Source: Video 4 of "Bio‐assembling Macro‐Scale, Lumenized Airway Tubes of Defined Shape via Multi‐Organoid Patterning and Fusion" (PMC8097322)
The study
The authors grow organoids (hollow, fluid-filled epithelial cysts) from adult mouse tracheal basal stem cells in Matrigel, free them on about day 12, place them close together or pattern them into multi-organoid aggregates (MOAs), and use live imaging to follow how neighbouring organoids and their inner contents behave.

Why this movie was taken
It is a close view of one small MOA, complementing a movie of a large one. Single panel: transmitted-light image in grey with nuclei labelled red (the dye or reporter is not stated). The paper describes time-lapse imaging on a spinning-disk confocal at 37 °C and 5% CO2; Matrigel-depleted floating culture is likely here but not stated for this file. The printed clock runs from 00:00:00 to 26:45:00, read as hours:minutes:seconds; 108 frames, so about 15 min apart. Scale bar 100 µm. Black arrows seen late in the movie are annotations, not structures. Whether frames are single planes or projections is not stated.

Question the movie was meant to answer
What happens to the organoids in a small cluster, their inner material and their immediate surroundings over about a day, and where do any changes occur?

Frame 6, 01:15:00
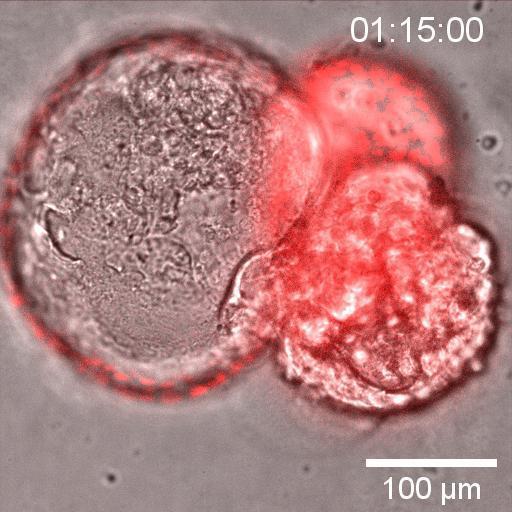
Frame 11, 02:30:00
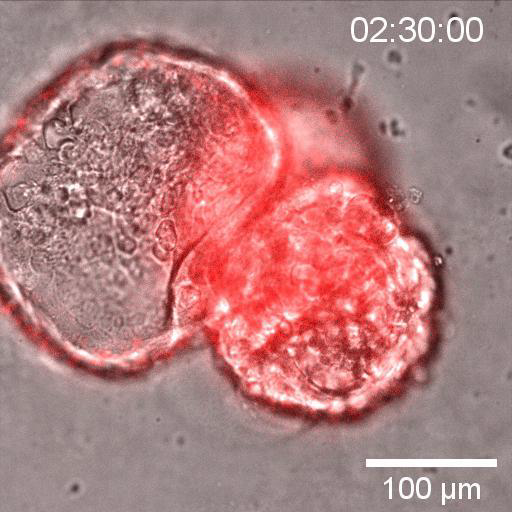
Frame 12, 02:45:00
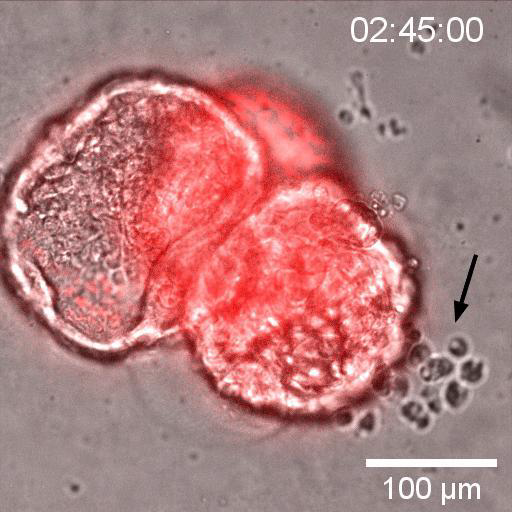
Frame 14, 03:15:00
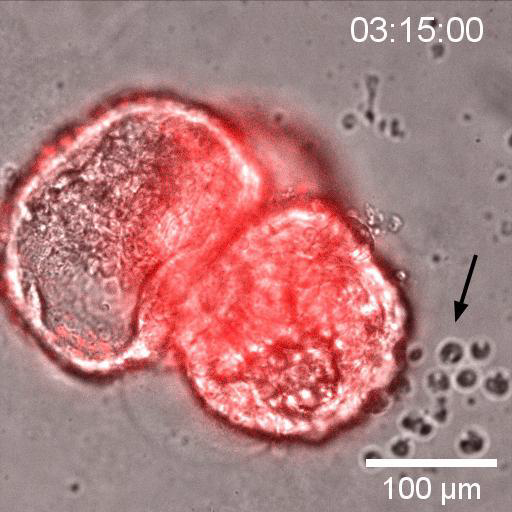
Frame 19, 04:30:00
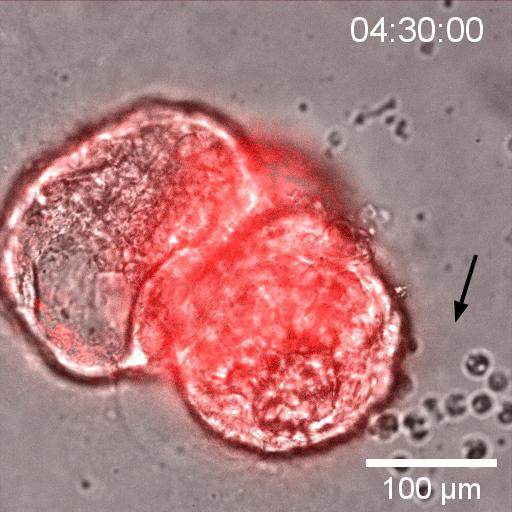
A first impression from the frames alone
Rapid shrinkage of one organoid coincides with expulsion from its neighbour's far wall. Seen: between 02:30 and 02:45 the large cyst loses roughly a fifth of its profile. In the same interval about a dozen round bodies appear outside the dense organoid, which keeps its size. The large cyst was already shrinking from about 02:00. Its early lumen held a chain of small round bodies, out of view by 01:15. Inference: the two organoids may be hydraulically coupled, by a brief lumen passage, fluid driven through the shared wall, or contact tension that squeezes one and stresses the other. Coincidence, a common disturbance or a shifted optical section remain possible. The visible partition stays continuous, so passage of solids is a guess.

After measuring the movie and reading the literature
One cyst deflates as cells appear beside neighbour
In one small cluster of mouse airway organoids, a large fluid-filled cyst abruptly shrinks within a 15-minute step, and in that same step about a dozen round bodies appear beside the neighbouring organoid; this was seen once, and whether one event causes the other is untested.

What cannot be tested comes first: this movie carries no luminal tracer and no volume, and shows one cluster. Cause is therefore open.

Two airway organoids sit pressed together, with a third out of focus behind. The large clear one shrinks early, in two steps. Its median chord falls from 302 to 282 µm at 02:00 and from 270 to 228 µm at 02:45, then holds. Traced outlines give 18% and 27% area loss; ellipse fits give only 11% for the second. The step is solid, its size less so. At that second step about thirteen round bodies appear beside a wall of the dense organoid that was clean one frame before. Five of the thirteen lie where the dense organoid had been and could have been uncovered; seven lie well outside. The dense organoid keeps its traced area within error.

A focus jump is unlikely to explain it. The dish background stays still, though that patch has little texture, and the cyst wall thickens and wrinkles. Nuclei do come into view over the lumen, so the section changed; I read this as the cyst flattening.

The link between the two events rests on one coincidence. Of two cyst steps, one came with a large burst. Of three release onsets checked, only one came with a step: at 06:15 and 13:15 the cyst chord does not drop in that interval. On the other side, a few bodies do appear at another part of the dense wall from the first step, and chance alone would rarely line up so few events. The dense organoid is also carried about 18 µm towards the cyst as it collapses, and blurred blobs already clung to its wall, so a mechanical tug is the most credible link. Fluid driven through the partition is less so, since a few nanolitres would have to cross a neighbour that does not visibly swell.

The vanished chain of small bodies is better explained by a changed plane, since blurred bodies persist there.

No other opened movie tests the timing.

The paper reports these releases and explains them by rupture, fluid escape and pressure equalisation. Its figures plot whole-aggregate area and released area, not one organoid against its neighbour. Elsewhere, luminal pressure is known to drive fusion of neighbouring lumens. What is left is a measured deflation and an unexplained coincidence, seen once.

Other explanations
1) Mechanical link: the collapsing cyst drags the attached neighbour and dislodges cells at its far wall, about 20%. For: 18 µm movement in the same frame pair; blurred round blobs already sat on that wall at frames 6-11. Against: 1 event; no force or stress measured; 2 of 3 releases need no step. Movement at the first step was not separately measured, because the whole cluster drifts there.
2) Hydraulic passage through the partition, the reader's main idea, about 8%. For: timing only. Against: taken as spheres, the cyst loses about 1.1 nL (ellipse) to 2.8 nL (trace) while a neighbour of about 4 nL shows no swelling beyond error, so fluid would have to pass straight through it; the visible partition stays continuous. Inference, with no tracer and no volume.
3) Bodies came from elsewhere (the cyst, the third organoid or above the plane) and settled or were uncovered, about 15%. For: 5 of 13 lie within the earlier footprint; the origin was not imaged; the authors' arrow marks a site but is not proof. Against: 7 of 13 are clearly outside the footprint.
4) Change of optical section accounts for the shrinkage or for the bodies, about 7%. For: nuclei over the lumen come into view at that frame. Against: dish background steady, wall thicker and wrinkled, smaller outline persists.

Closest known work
Nearest: PMC8097322 (the source; opened in passages). Same: release by rupture with fluid loss, in this very movie. Left over: a measured two-step deflation of one organoid and its single coincidence with bodies beside the neighbour. PMC12238380 (opened in passages): in MDCK, pancreatic and epiblast systems luminal pressure drives fusion of neighbouring lumens, fluid injection triggers fusion within minutes; no cell release at a neighbour's far wall in the passages read. PMC8445475 (not opened; abstract): theory of lumens exchanging fluid by pressure difference. PMC6773445 (not opened; abstract): hydraulic feedback on the size of one vesicle.

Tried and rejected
Whole-aggregate mask: 164,406 to 148,009 px at frames 8-9, but only 141,550 to 137,546 at 11-12; the frame-12 mask includes debris and arrow, so it understates that step. Ellipses for the dense organoid: unstable. Single chord at x=110: hit the frame edge; replaced by nine columns, of which x=90-110 at frames 54-58 are contaminated by the released clump. Automatic object count: bodies merge, so the count of 13 is by eye. Dark-body counter: no output. Upper-right debris matching: followed the moving aggregate. My first report gave the neighbour's shift as 15 µm from a vertex mean and said the first step had no bodies at the neighbour; both are corrected here.

